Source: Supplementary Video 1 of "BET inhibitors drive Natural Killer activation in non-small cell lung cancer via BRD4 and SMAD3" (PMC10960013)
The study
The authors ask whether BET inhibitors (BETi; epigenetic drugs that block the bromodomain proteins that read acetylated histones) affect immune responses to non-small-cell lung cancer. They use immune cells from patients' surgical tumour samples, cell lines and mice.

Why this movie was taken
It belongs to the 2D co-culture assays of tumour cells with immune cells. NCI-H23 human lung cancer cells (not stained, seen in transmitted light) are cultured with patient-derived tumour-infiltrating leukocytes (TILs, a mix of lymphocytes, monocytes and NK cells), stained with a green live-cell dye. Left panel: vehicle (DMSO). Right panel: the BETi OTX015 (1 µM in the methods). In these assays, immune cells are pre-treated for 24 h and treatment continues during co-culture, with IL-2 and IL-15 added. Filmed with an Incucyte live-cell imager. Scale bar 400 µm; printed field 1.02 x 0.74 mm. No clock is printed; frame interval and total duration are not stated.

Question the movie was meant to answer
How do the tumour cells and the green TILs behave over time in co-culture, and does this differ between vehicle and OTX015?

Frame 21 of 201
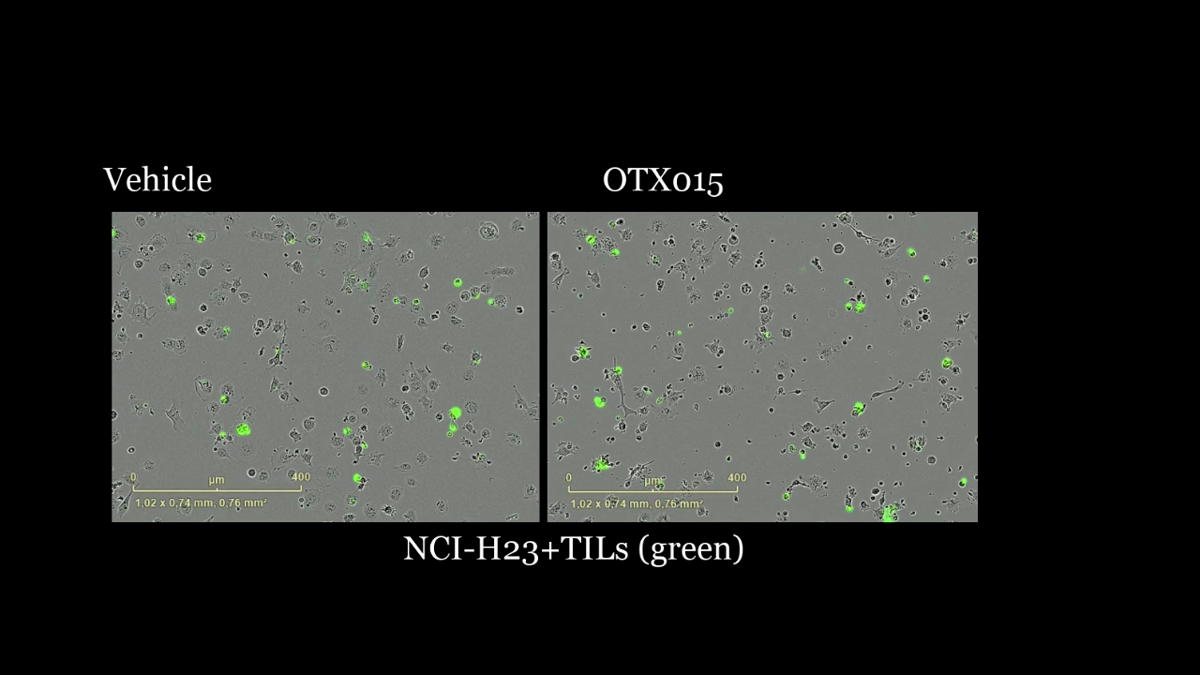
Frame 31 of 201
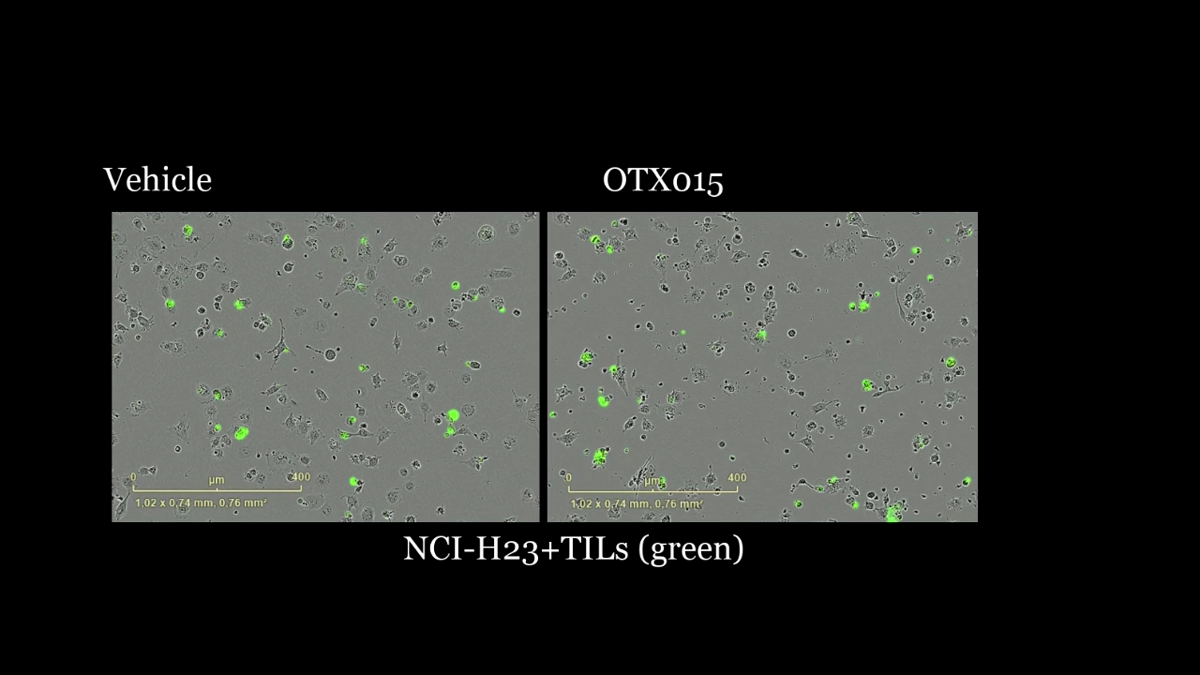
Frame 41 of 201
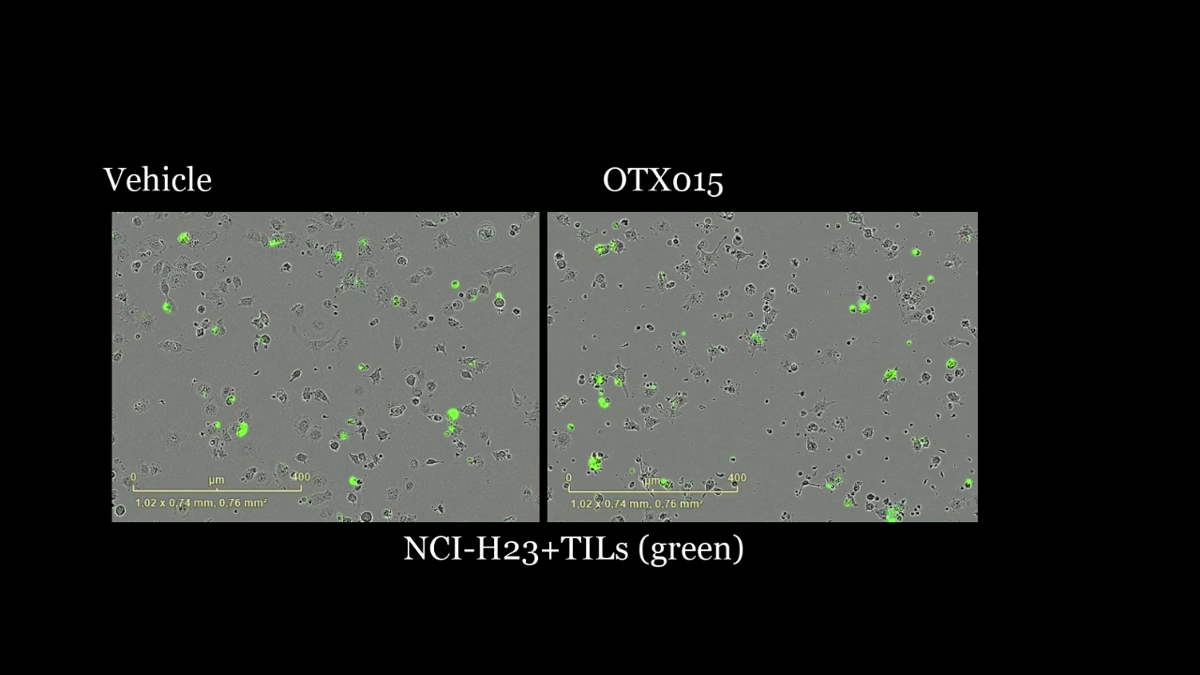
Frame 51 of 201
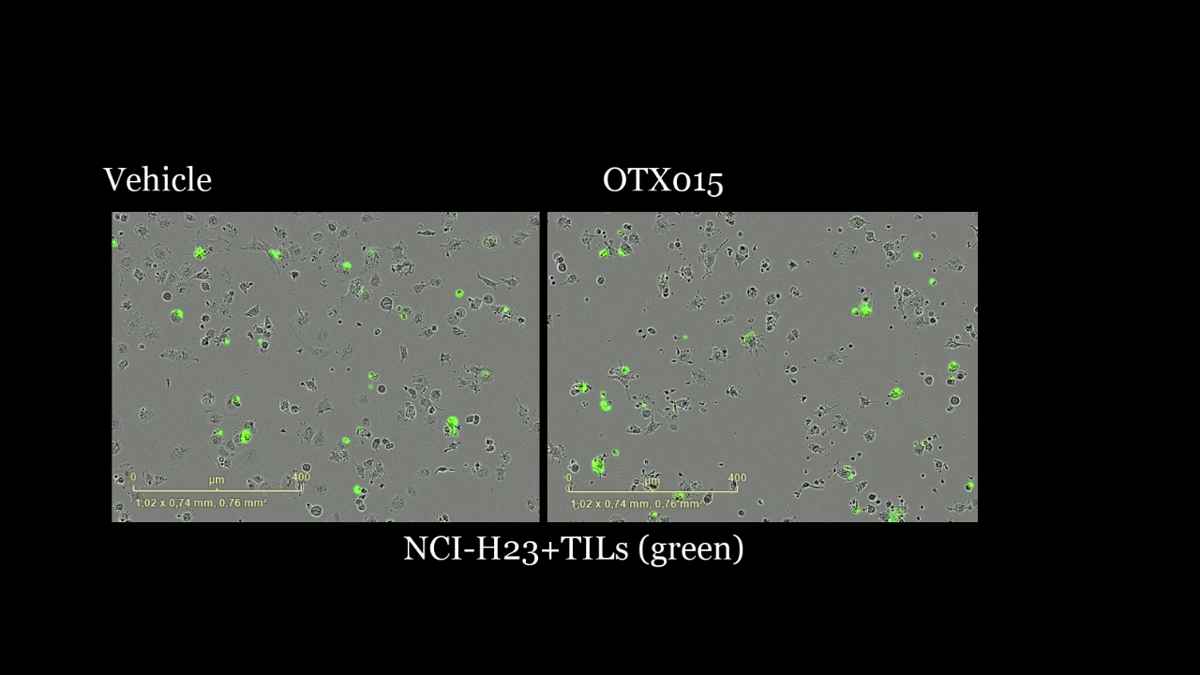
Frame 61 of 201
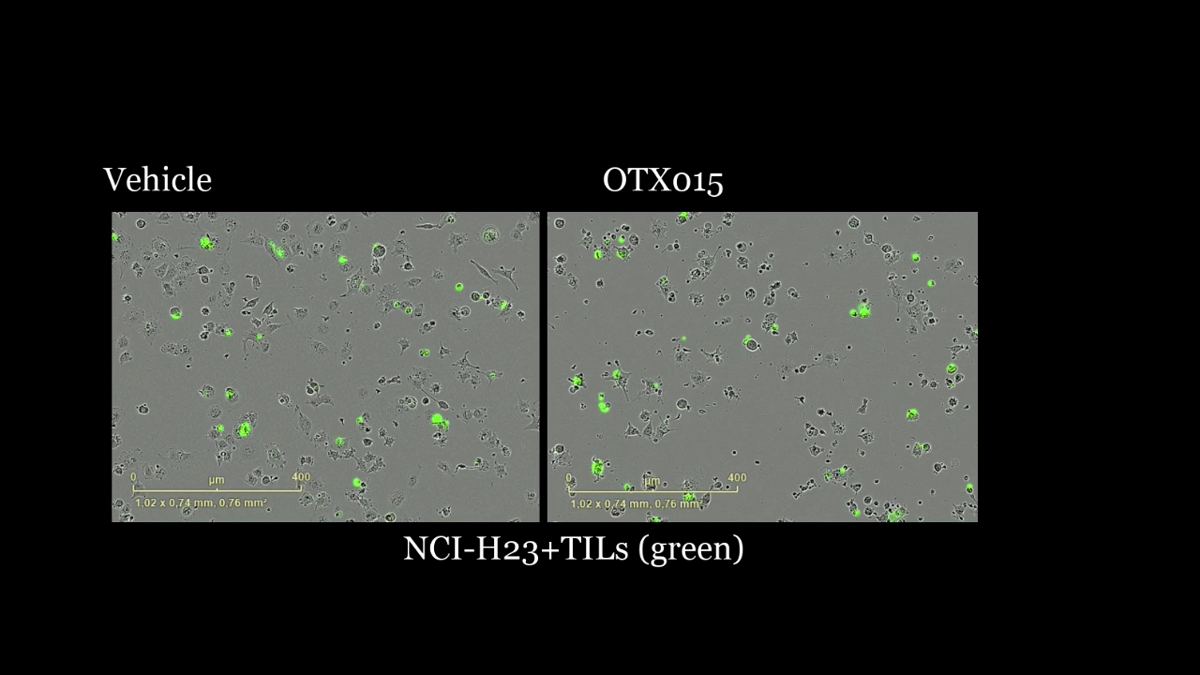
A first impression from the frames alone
One small dye spot seems to travel on successive tumour cells for most of the movie without visible killing. In nearly every image a single small labelled spot lies on or beside a tumour cell, shifting little between images and drifting roughly 200 µm down and to the right overall (my estimate from the scale). Its hosts are rounded (21-31), star-shaped (41), elongated (61-81), granular (91-111) and spiny or tailed (151-161), and none visibly lyses. If it is one TIL, it is a long-lived, non-killing passenger that passes between neighbours or is carried by a crawling host. If it is dye acquired by a tumour cell through trogocytosis or uptake, it marks a tumour lineage rather than a leukocyte. Either reading matters for scoring contacts as attacks. The notes mention several of these contacts separately but do not join them.

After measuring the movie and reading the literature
Small dyed body rides a crawling tumour cell
In one lung cancer co-culture movie, one small dyed immune-cell-sized body stays at a crawling tumour cell in 17 of 17 images (about 32 hours if images are 2 hours apart), apparently through one division of that cell, and no tumour cell under it is seen to die.

Limits first: this is one spot in one movie. Live or dead state, immune subset and internalisation cannot be tested, the 2 h interval is inferred, and it did not repeat among the seven farthest-moving Video 3 vehicle tracks.

The spot itself is real. The file holds 19 distinct images. From frame 21 to 181 the spot is found in 17 of 17, with a width of 10.6-12.2 um and no other spot within 140 um; random scattering gave no such chain in 20,000 trials. After jitter correction it moves 177 um net, the only one of 21 long vehicle tracks above 100 um. By eye it is at a tumour cell in every image and no host is seen to lyse. An automatic contact test does not help, because it also scores 291 of 325 small spots as touching.

The reader saw a chain of different hosts. I see fewer. At frame 31 the host is a compact dark oval; at 41 there are two flat cells with the spot between them; then it leaves with one. Two unlabelled neighbours change from rounded to paired in the same way, so division is likely. At 121-131 spot and host shift about 60 um together and leave no cell behind. Spot and host steps correlate (0.73, 0.90; 0 of 5,000 permutations as high), although I marked hosts by eye, not blind. A hand-off at 141-151 or 171-181 remains open.

A carried, surface-attached TIL or TIL remnant fits best. The body projects past the host in several images, is not split at the apparent division, and is preceded in frame 11 by a matching free spot. That argues against dye acquired by the tumour cell. It need not be alive. A similar case is present in the OTX015 panel, so the behaviour is not specific to vehicle.

The paper does not report it. Its own data predict weak killing here: NCI-H23 with TILs alone grows almost like controls (Fig. 1C) and AnnexinV+ cells are 3.88% against 1.97% (Suppl. Fig. 2F). Its 2D synapse score counts coloured objects within tumour area (Fig. 5I) and would count such a passenger throughout.

Non-lethal contact is well known (PMC8410835; PMC3945532). What remains is a single long case with apparent host division: a modest caution for overlap scoring.

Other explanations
1. A TIL passing between neighbours: about 18%. For: late offsets, crowding, 2 h gaps (if 2 h) hide excursions. Against: spot and host move together at 121-131 and no cell is left behind; the early 'switch' fits division.
2. Dye acquired by the tumour cell (trogocytosis, debris uptake), marking a tumour lineage: about 8%. Against: compact 11-12 um body, outside the host outline in several images, not split at the apparent division, similar free spot beforehand. An engulfed TIL or dead TIL debris is not excluded where the spot overlies the host.
3. Successive different spots: <2%.
4. Artefact: <2%. Held frames reduce the series to 17 images and jitter inflates steps, both corrected.
Needed and not possible here: viability dye, CD45/CD8/CD56 label, tumour membrane label, z-sections, faster sampling.

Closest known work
Nearest: PMC8410835 (opened). Same: most single CTL-tumour contacts are non-lethal (60-70% or >90% followed by survival). Differs: identified CTL, 3D or in vivo; in vivo contacts median 15 min. Left as new: one very long 2D contact with a carried body and apparent host division.
PMC3945532 (opened). Same: NK cells stay attached to targets after conjugation, one for almost an hour; 205 resting-NK contacts gave two kills. Differs: 8 h movies, much shorter contacts.
PMC3610684 (opened): immune cells inside tumour cells, including a LAK cell in a dividing Chang liver cell; internalised, not shown here.
PMC3824662, PMC9016064 and PMC10371334: abstracts only.
A search for lymphocytes carried by migrating tumour cells found no match; absence from this search is not proof.

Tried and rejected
- Two other candidate spots do not end in the lower-right group.
- Full-frame phase correlation missed the jitter because of fixed overlay; texture matching found up to about 10 px.
- Automatic contact as evidence of specificity: dropped, 291 of 325 small spots also score as in contact.
- Brightness rise as biology: dropped, tracks vary 0.25-4.65 fold.
- Persistence as exceptional: dropped, 21 vehicle and 17 OTX015 tracks last >=12 images.
- Vehicle-specific: dropped, a similar case in OTX015.
- 'Long contacts never kill': not claimed. An OTX015 star-shaped cell with attached green from early on is rounded from about frame 121.
- Repeat in Video 3: 0 of 7 tracks viewed.

